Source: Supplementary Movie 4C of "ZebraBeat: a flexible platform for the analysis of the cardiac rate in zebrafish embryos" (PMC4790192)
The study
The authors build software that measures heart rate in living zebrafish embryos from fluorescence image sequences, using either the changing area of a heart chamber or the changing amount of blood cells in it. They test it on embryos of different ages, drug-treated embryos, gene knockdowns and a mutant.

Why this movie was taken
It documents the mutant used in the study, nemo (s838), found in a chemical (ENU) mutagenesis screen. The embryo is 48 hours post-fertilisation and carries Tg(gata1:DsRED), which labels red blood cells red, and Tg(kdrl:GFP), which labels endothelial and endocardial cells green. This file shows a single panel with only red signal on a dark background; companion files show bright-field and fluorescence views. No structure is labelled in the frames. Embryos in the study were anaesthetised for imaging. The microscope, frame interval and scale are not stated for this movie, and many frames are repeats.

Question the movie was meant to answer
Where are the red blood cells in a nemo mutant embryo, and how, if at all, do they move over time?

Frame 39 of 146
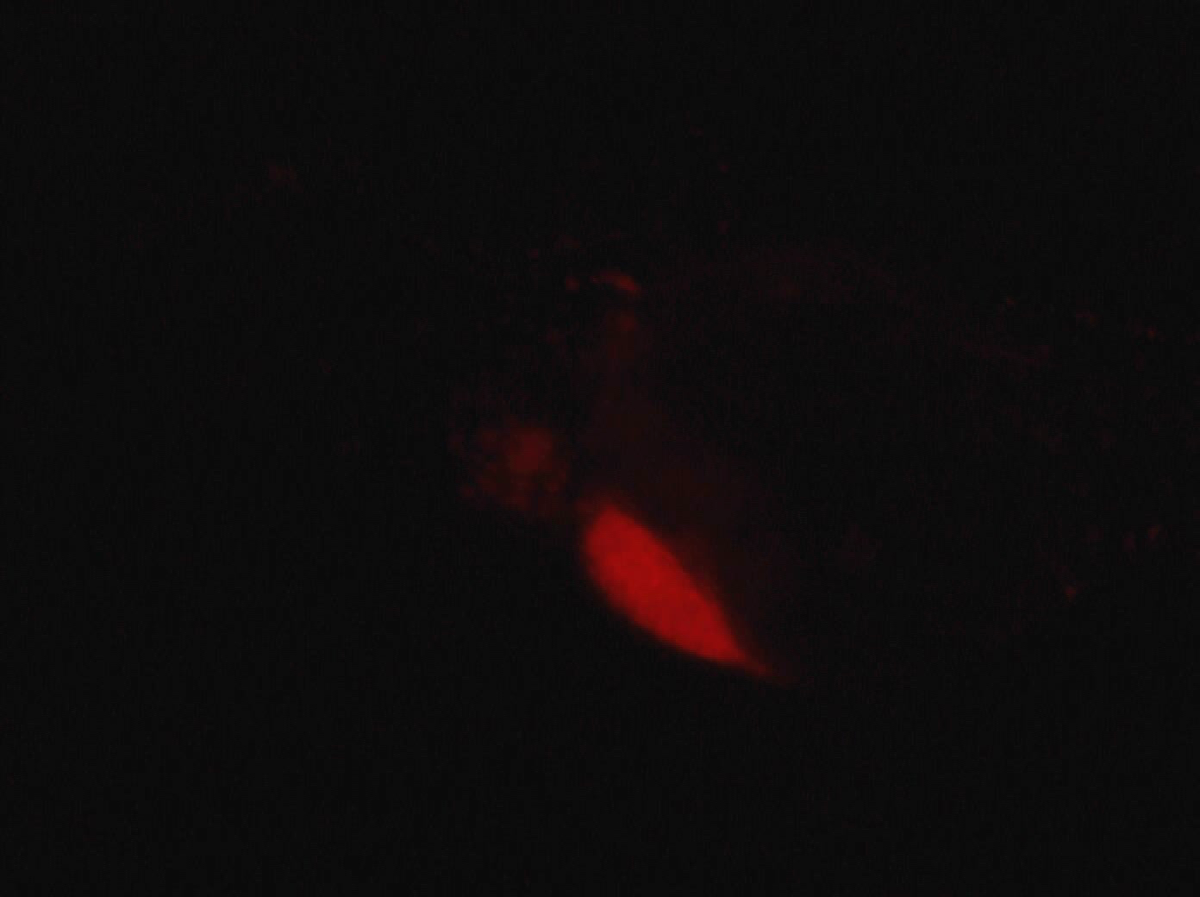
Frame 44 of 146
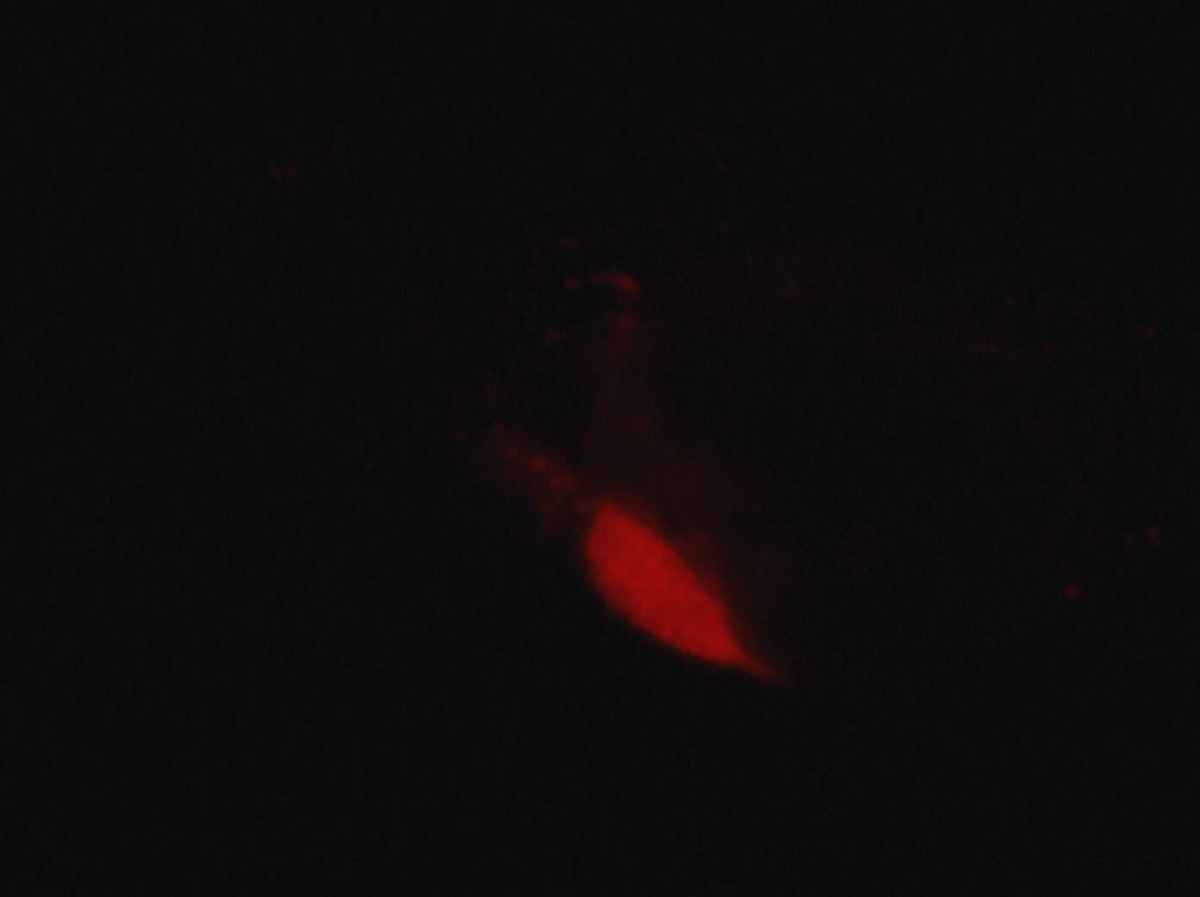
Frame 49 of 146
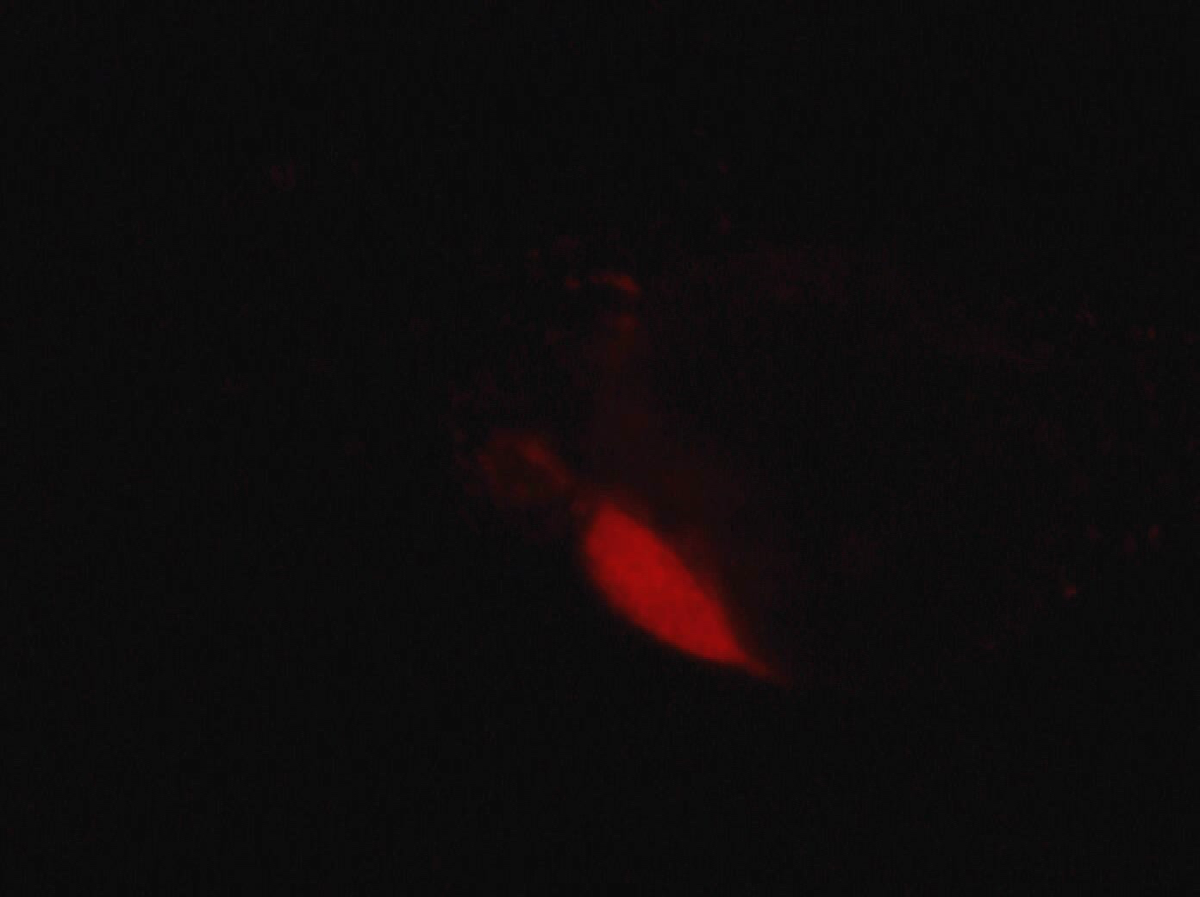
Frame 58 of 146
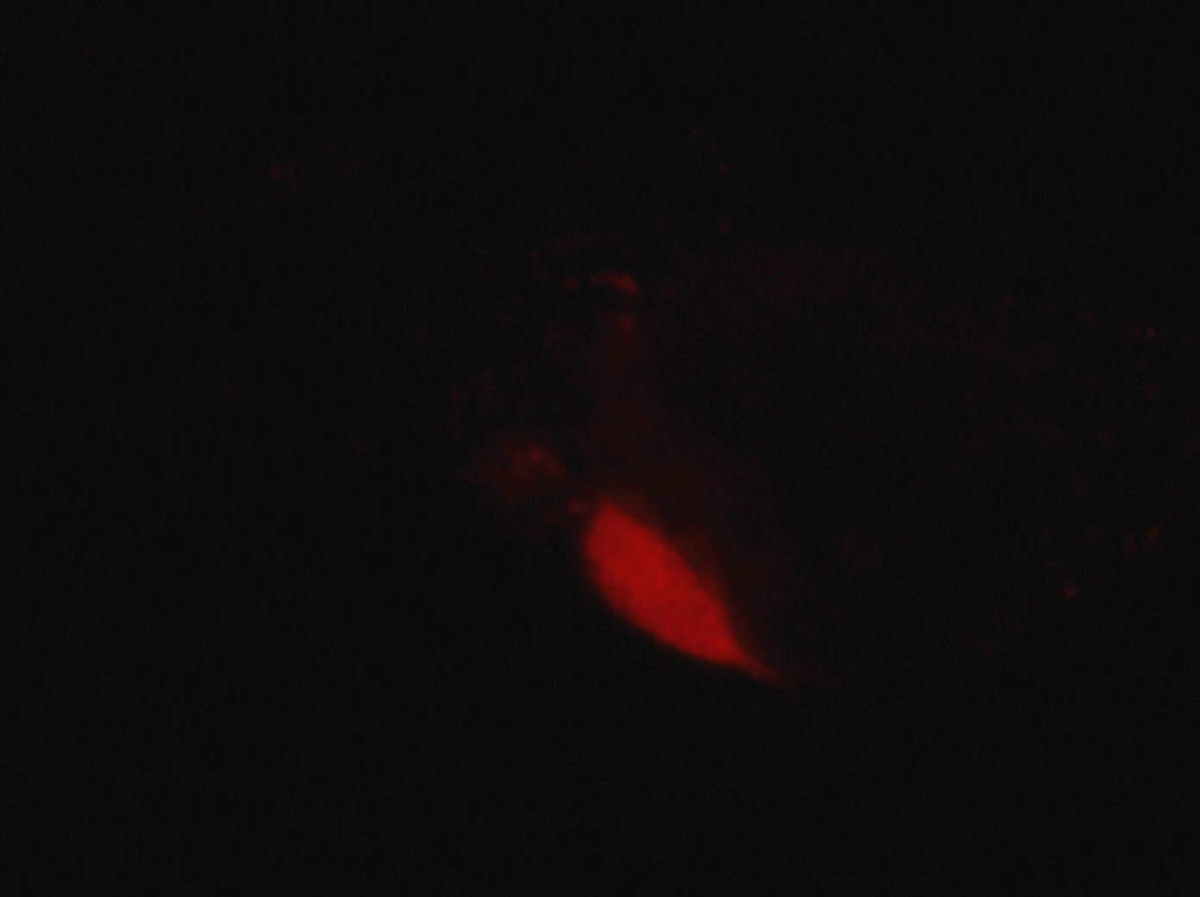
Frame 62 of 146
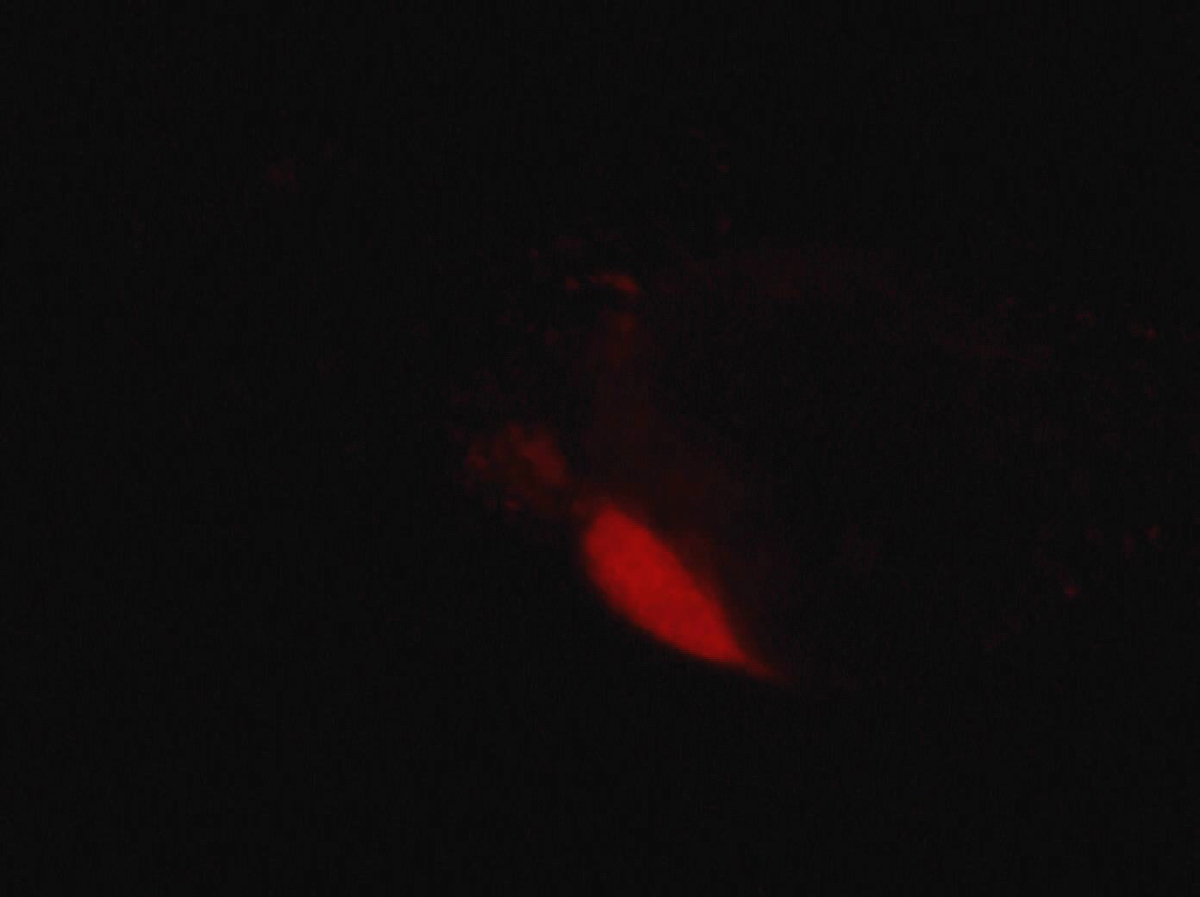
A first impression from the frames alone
The inflow pool swells as the heart's erythrocyte group shrinks and narrows as it refills, like a closed to-and-fro exchange. Seen: between 39 and 44 the heart's group collapses to an oblique band with about half its signal while the pool spreads by about 8%; this reverses partly at 49, recurs at 58 and reverses at 62. Across the 32 distinct pictures the earlier measurements gave a correlation of about -0.9, and the arc behind the ear did not follow. Known: one-way inflow should not enlarge the upstream reservoir at each contraction. Inference: contraction returns cells through an inlet that does not seal, so the pool is a compliant part of the same cavity. The rival is that the beating heart flattens or tugs the pool while its own cells leave focus.

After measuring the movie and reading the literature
Stalled embryo heart may trade blood with inflow pool
In one mutant zebrafish embryo filmed without circulation, the blood pool feeding the heart widened and brightened when the heart lost signal and did the reverse as it refilled (29 of 32 steps), as if blood were pushed backwards, although no cell was followed.

What could not be tested comes first. No blood cell was followed through the heart's inlet, there is one embryo, and there is no 48 hpf sibling movie. The mechanism and its link to nemo are therefore inference.

What is seen is solid. Nearly all labelled blood cells sit in a spindle-shaped pool on the front of the yolk, where veins meet the heart, with a small group in the heart. The 146 frames hold 33 distinct pictures. Heart and pool change in opposite directions in 29 of 32 steps; the three exceptions have almost no heart change. The correlation with pool area is -0.92, or -0.97 without slow fading. Between the pictures ending at 43 and 48 the heart loses 35% (the reader said about half) and the pool spreads 8%; this partly reverses, recurs and reverses again. Yolk, head and ear arc do not follow; the vertical stalk follows weakly (-0.48).

The new measurement is a budget. If heart cells left forwards, total red signal around heart and pool should fall with the heart, with slope 1. It is 0.00 (CI -0.18 to 0.22), and three boxes exclude 1. The pool gains 3.9% in signal while the heart loses 33%. Simple flattening of the pool should not add signal.

Several measurements count against a clean closed exchange. The ratio of gain to loss depends on how widely the pool is outlined and on the unknown display curve. The core dims 1.9% as the pool spreads, and pool signal grows as the 0.65 power of area, so brightening of a dense pool by spreading alone remains possible. Signal in the neck rises only weakly when the heart is empty. Near the inlet the outer edge moves inward, which suggests some tugging. I put exchange at about 70% and deformation as main cause at about 25%.

None of four other movies firmly repeats it. Bright-field shows a weak trend, but its yolk control is as strong; the green movie cannot outline the pool; the circulating 96 hpf fish is too coarse a control.

The paper reports accumulation at the inflow tract with a normal rate; I found no backflow described. Reversing flow is well known: the nearest opened paper is the outflow-blocked prkd2 mutant, with ventricle-to-atrium reflux, and atrium-less adults reflux into the sinus venosus. What is left as new is modest: an apparent heart-to-pool exchange in one nemo embryo. Photoconverted pool cells, fast volume imaging and siblings would decide it.

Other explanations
1. Mechanical flattening or tugging of the pool by the beating heart while heart cells leave view (about 25%). For: core -1.9% while area +6.3%; inlet outer edge moves inward; a densely packed pool could brighten merely by spreading (exponent 0.65). Against: simple flattening conserves pool signal, yet it rises 3.9%; the match to the heart's loss would be coincidence. Probably contributes, since a filling sac also deforms. 2. Defocus of heart cells unrelated to the pool (under 3%): blur would stay local and would not move the far yolk-side edge of the pool. 3. Flicker, drift or compression (under 3%): yolk, head and arc do not follow and both halves of the file agree; the stalk does follow weakly (-0.48), which could be true slight filling of a connected vein or stray light. 4. Reflux normal for any 48 hpf heart: this competes with nemo specificity, not with the exchange, and is untested.

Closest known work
Nearest: PMC7969590 (opened at passages): zebrafish prkd2 s411 mutants with a beating heart and blocked outflow show retrograde flow from ventricle to atrium by 72 hpf. Same: beating heart, lost circulation, blood reversing. Left as new: another mutant, 48 hpf, the reversal reaches the inflow pool, with a signal budget, in one embryo. PMC10485058 (opened at passages): adult nr2f1a mutants, effectively lacking an atrium, reflux from ventricle into the sinus venosus, never seen in wild-type adults; same site, different age and anatomy. PMC3936829 (opened at passages): cold-raised medaka with back-and-forth flow and masses of blood cells in heart and vessels. PMC2773122 (opened at one passage; abstract): before valves develop, flow normally reverses between atrium and ventricle. Other searches gave nothing closer.

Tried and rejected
Saturation, flicker, drift, repeated frames and encoding halves do not make the effect. Dropping the two emptiest pictures leaves r = -0.86; circularly shifted series give -0.49 to 0.37; lag-1 correlations are about 0, so phase is unreadable. Display exponents change the slope, not its sign. Bright-field redness rejected as a repeat because its yolk control is as strong. In the green movie the outer wall moves slightly with heart shape (r to 0.61) but the far pool edge gives -0.46 to 0.44 and is too noisy to use. Pool length did not follow the heart in the second half (r = 0.15).

